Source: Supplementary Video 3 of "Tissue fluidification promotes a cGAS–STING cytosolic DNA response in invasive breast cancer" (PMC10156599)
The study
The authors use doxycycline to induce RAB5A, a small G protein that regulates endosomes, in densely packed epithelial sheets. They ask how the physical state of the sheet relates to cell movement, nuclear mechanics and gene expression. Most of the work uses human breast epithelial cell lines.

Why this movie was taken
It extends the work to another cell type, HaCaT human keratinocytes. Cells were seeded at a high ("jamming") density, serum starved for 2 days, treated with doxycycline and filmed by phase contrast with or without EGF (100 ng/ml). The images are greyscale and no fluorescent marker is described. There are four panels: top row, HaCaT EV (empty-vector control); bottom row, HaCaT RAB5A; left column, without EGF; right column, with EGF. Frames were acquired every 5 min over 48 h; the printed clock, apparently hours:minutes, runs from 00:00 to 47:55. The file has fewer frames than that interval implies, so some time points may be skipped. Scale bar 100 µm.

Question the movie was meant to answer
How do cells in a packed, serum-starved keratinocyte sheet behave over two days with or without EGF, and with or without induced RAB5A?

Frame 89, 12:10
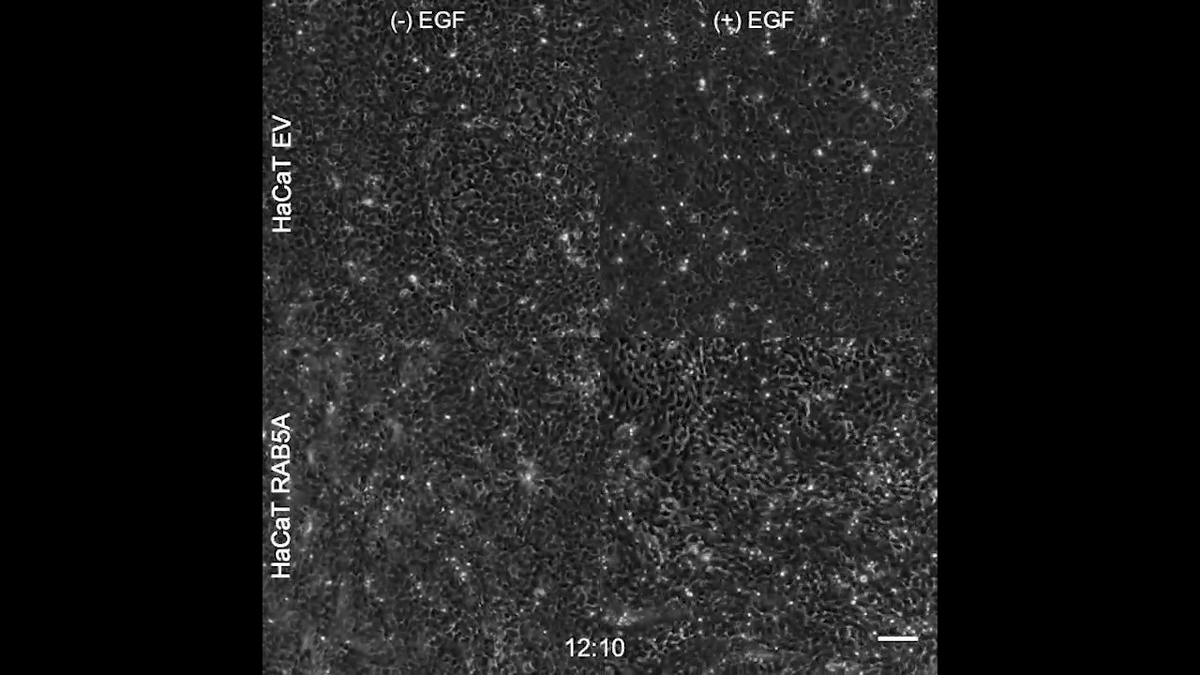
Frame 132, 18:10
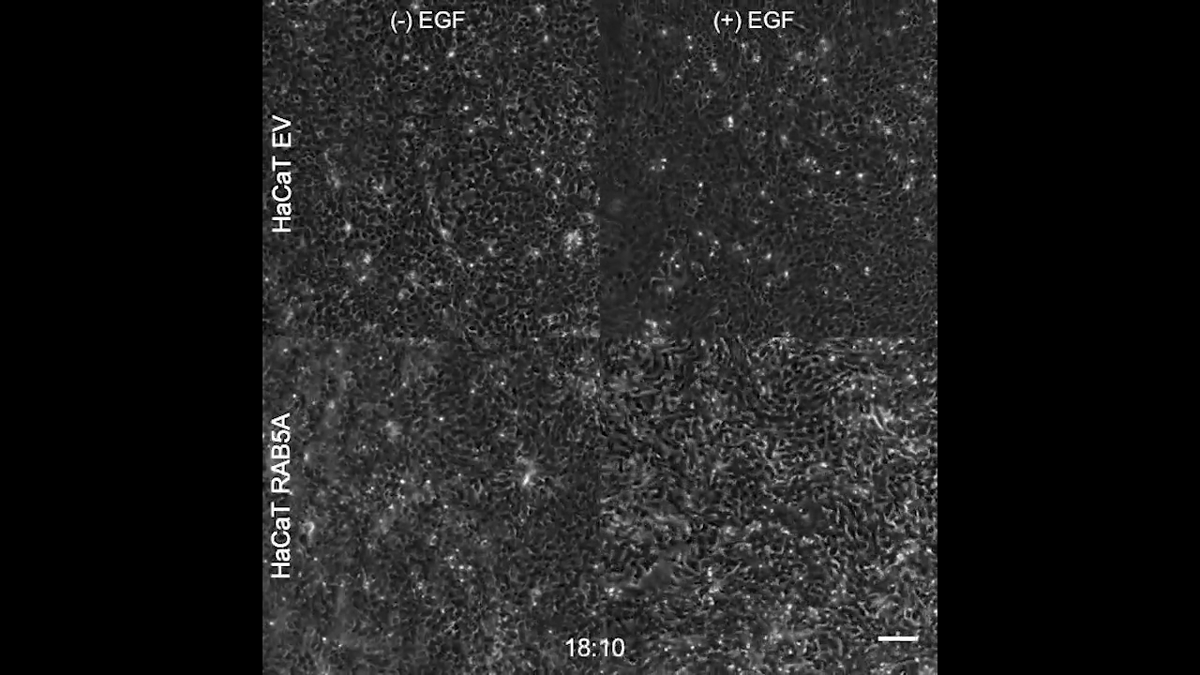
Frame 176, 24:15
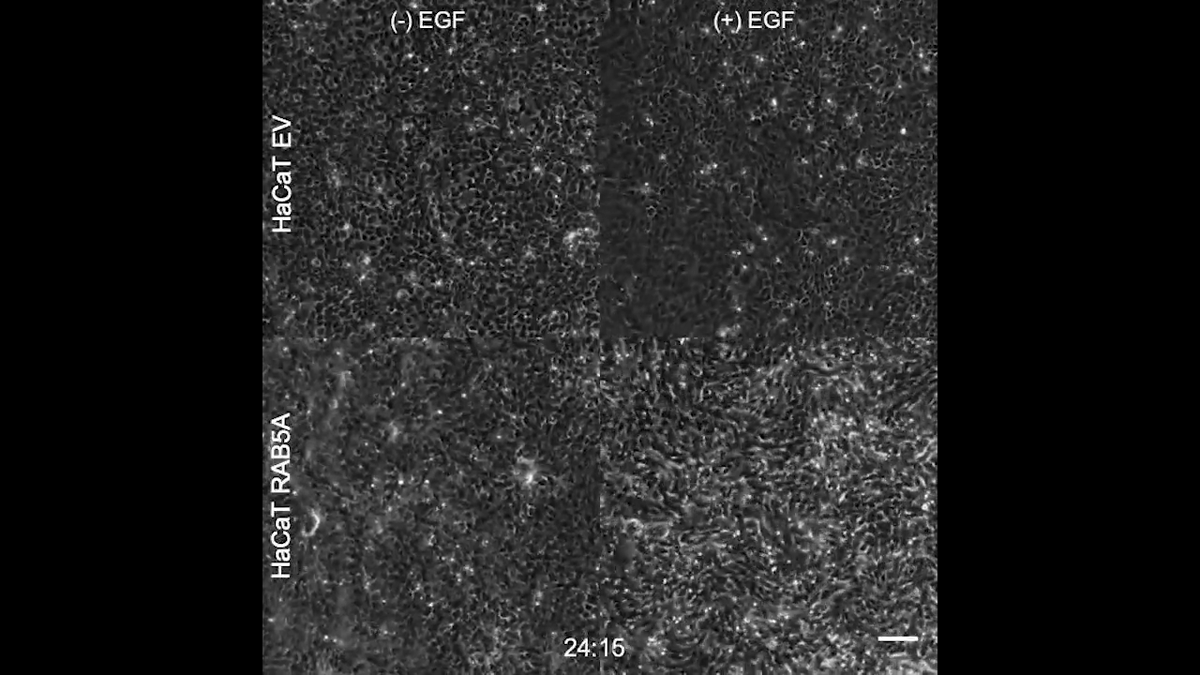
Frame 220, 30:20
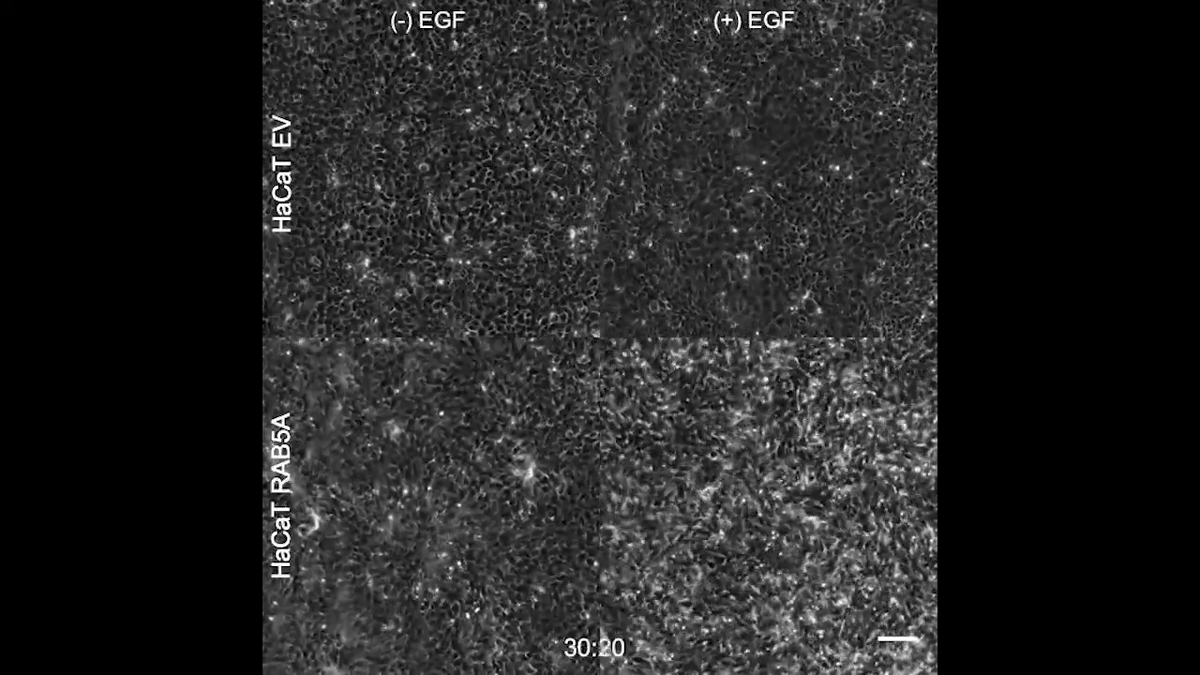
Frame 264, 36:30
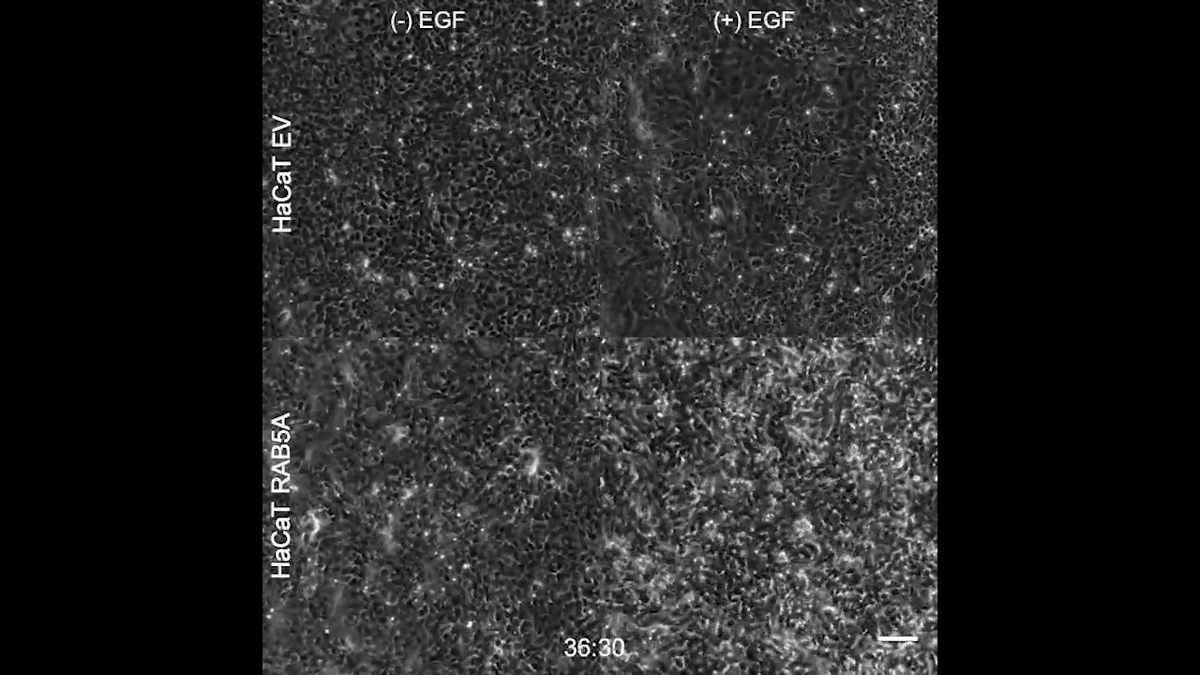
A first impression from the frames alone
RAB5A gives an early start and early slowdown, so the ranking of the two EGF sheets reverses. Seen: the RAB5A sheet moves first (25-28 µm/h around 08:00-14:00) and then slows to about 12 µm/h by 30:00, while the control starts about five hours later and climbs to about 35-38 µm/h with one shared heading. Known: in other epithelia RAB5A promotes EGFR internalisation and collective motion. Inference: in HaCaT, RAB5A may shift the EGF response in time, with a faster rise and faster exhaustion, instead of simply increasing motility. Receptor downregulation, EGF depletion, more division and crowding, or looser junctions could each explain it. A study that scored one time window would draw opposite conclusions from 10 h and 28 h.

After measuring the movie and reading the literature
RAB5A skin-cell sheets start sooner, align less
In the one field per condition filmed here, a keratinocyte sheet with extra RAB5A started moving about six hours before the control after EGF but lined up much less and faded, so the control overtook it at about 15 hours, a time course the source paper already plots from five fields per condition.

What is not tested comes first: this movie has one field per condition and no junction, signalling or cell-count readout, so it cannot say why the sheets differ.

What is seen agrees with the first reader. With the printed clock read frame by frame and a flow measurement that recovers an imposed shift, the RAB5A sheet reaches half-maximal speed at 7.2 h and the control at 13.2 h. RAB5A peaks near 26 µm/h at about 9 h. The curves cross once, at 14.8 h; by 27-30 h the control runs at 36 µm/h against 14.5. The reversal holds at every window size and lag tried. The RAB5A field was, however, already faster in the first three hours and carried more debris.

The interpretation is half right. The faster rise is supported. "The same response, shifted and exhausted early" is not enough: a shifted control would still become one stream. Control order peaks at 0.97, RAB5A at 0.57, and with common drift subtracted the RAB5A cells are the more mobile until about 37 h. The ranking reverses mainly because control motion adds up in one direction while more of the RAB5A motion cancels. RAB5A swirls also weaken, their correlation at 105 µm falling to about 0.2, as the sheet turns rough and clumped.

Evidence against a stronger claim: the paper's five-field mean shows RAB5A drift reaching about 17 µm/h and correlation persisting beyond 500 µm, above both unstimulated sheets. RAB5A cells therefore flock partly and briefly; they do not fail to flock. Control order collapses too, to 0.35 by the end. Coarse windows exaggerate RAB5A's slowdown (10 versus 16 µm/h), and nuclear tracking shows fluctuations still near 23 µm/h at 30 h, so individual exhaustion is mild.

Crowding or layering and weaker coupling are plausible causes; low calcium lowers order while sparing maximum speed in the same cell type. Receptor downregulation is untested.

The source paper already plots the early rise, crossing and fall in Extended Data Fig. 3a, with correlation and fluctuations in b and c; the HaCaT text I read mentions only enhanced flocking. Passages read in later HaCaT work give the control time course, streaming from about 16 h and peaking near 30 h. The 2017 RAB5A paper could not be read, and Video 2 gave no reliable test. Only the reading remains as new: earlier onset but weaker alignment, which needs independent, density-matched wells.

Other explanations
All causes are untested here.

1. Pure time shift / faster exhaustion of EGFR signalling (first reader). For: both sheets rise then fall, RAB5A first in each. Against as sole cause: a shifted EV curve would reach order near 0.97 and 35 µm/h drift; RAB5A reaches 0.57 and 14, and its residual motion peaks at 27 vs 16. No EGFR or ERK data. About 15% alone, 35% as contributor.

2. Weaker junctional coupling. For: low calcium leaves maximum EGF-driven speed little changed but lowers order (PMC6131553). Against: does not explain early onset or slowing; junctions not visible. About 30%.

3. Proliferation, crowding, multilayering. For: panel brightness 42 to 84, bright bodies 110 to about 300, late clumps. Against: nuclei not counted; contrast and debris contribute. About 40% as contributor to slowing.

4. Different starting density, debris or line. For: unequal debris and early speed at the start. Against: similar curves over 5 FOVs, but FOVs may share a well. About 25%.

5. PIV averaging. Exaggerates the late RAB5A drop but does not create the reversal, present at all four windows and two lags. Clock gaps and duplicates are handled by true-time pairing. Drift common to all panels is unlikely, since both -EGF panels are nearly still.

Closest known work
Nearest: PMC10156599 (source, opened in parts): same experiment, same curves in ED Fig. 3a-c. Left as new: only the reading that onset and alignment respond oppositely; not the data.

PMC6131553 (opened in parts): starved confluent HaCaT start long-range migration on serum, EGFR-dependent; EGF alone suffices; low calcium lowers order but not maximum speed. No RAB5A comparison in the passages read.

PMC12866692 (opened in parts): same starved HaCaT + 100 ng/ml EGF model; streaming from about 16 h, peak about 30 h; requires endocytosis and sustained ERK/AKT. Matches the EV panel; no RAB5A-over-EGF time course found in the passages read.

PMC9371707 (opened in parts): serum-stimulated starved keratinocytes, traction peaks early and decays; no RAB5A comparison found in the passages read.

PMC5407454 (title only; not in the open collection). Palamidessi 2019, cited in a check, not found in searches and not read.

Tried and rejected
Clock gaps and duplicates as cause: rejected, true times used. Common stage drift: unlikely, -EGF panels nearly still, though each panel is a separate field. PIV window or lag: changes the size of the late slowdown, not the reversal. "RAB5A never aligns", in my first draft: withdrawn, since ED Fig. 3a,b show a partial, transient alignment. An earlier window-size run returned no output. Cell density from texture scale: not usable, contrast changes dominate. Video 2 PIV: discarded; 36-66% valid vectors in many moving-panel bins, control near 7 px/h, opening about 6 h nearly frozen, time axis assumed. Video 1 viewed only; breast cells, no EGF contrast.

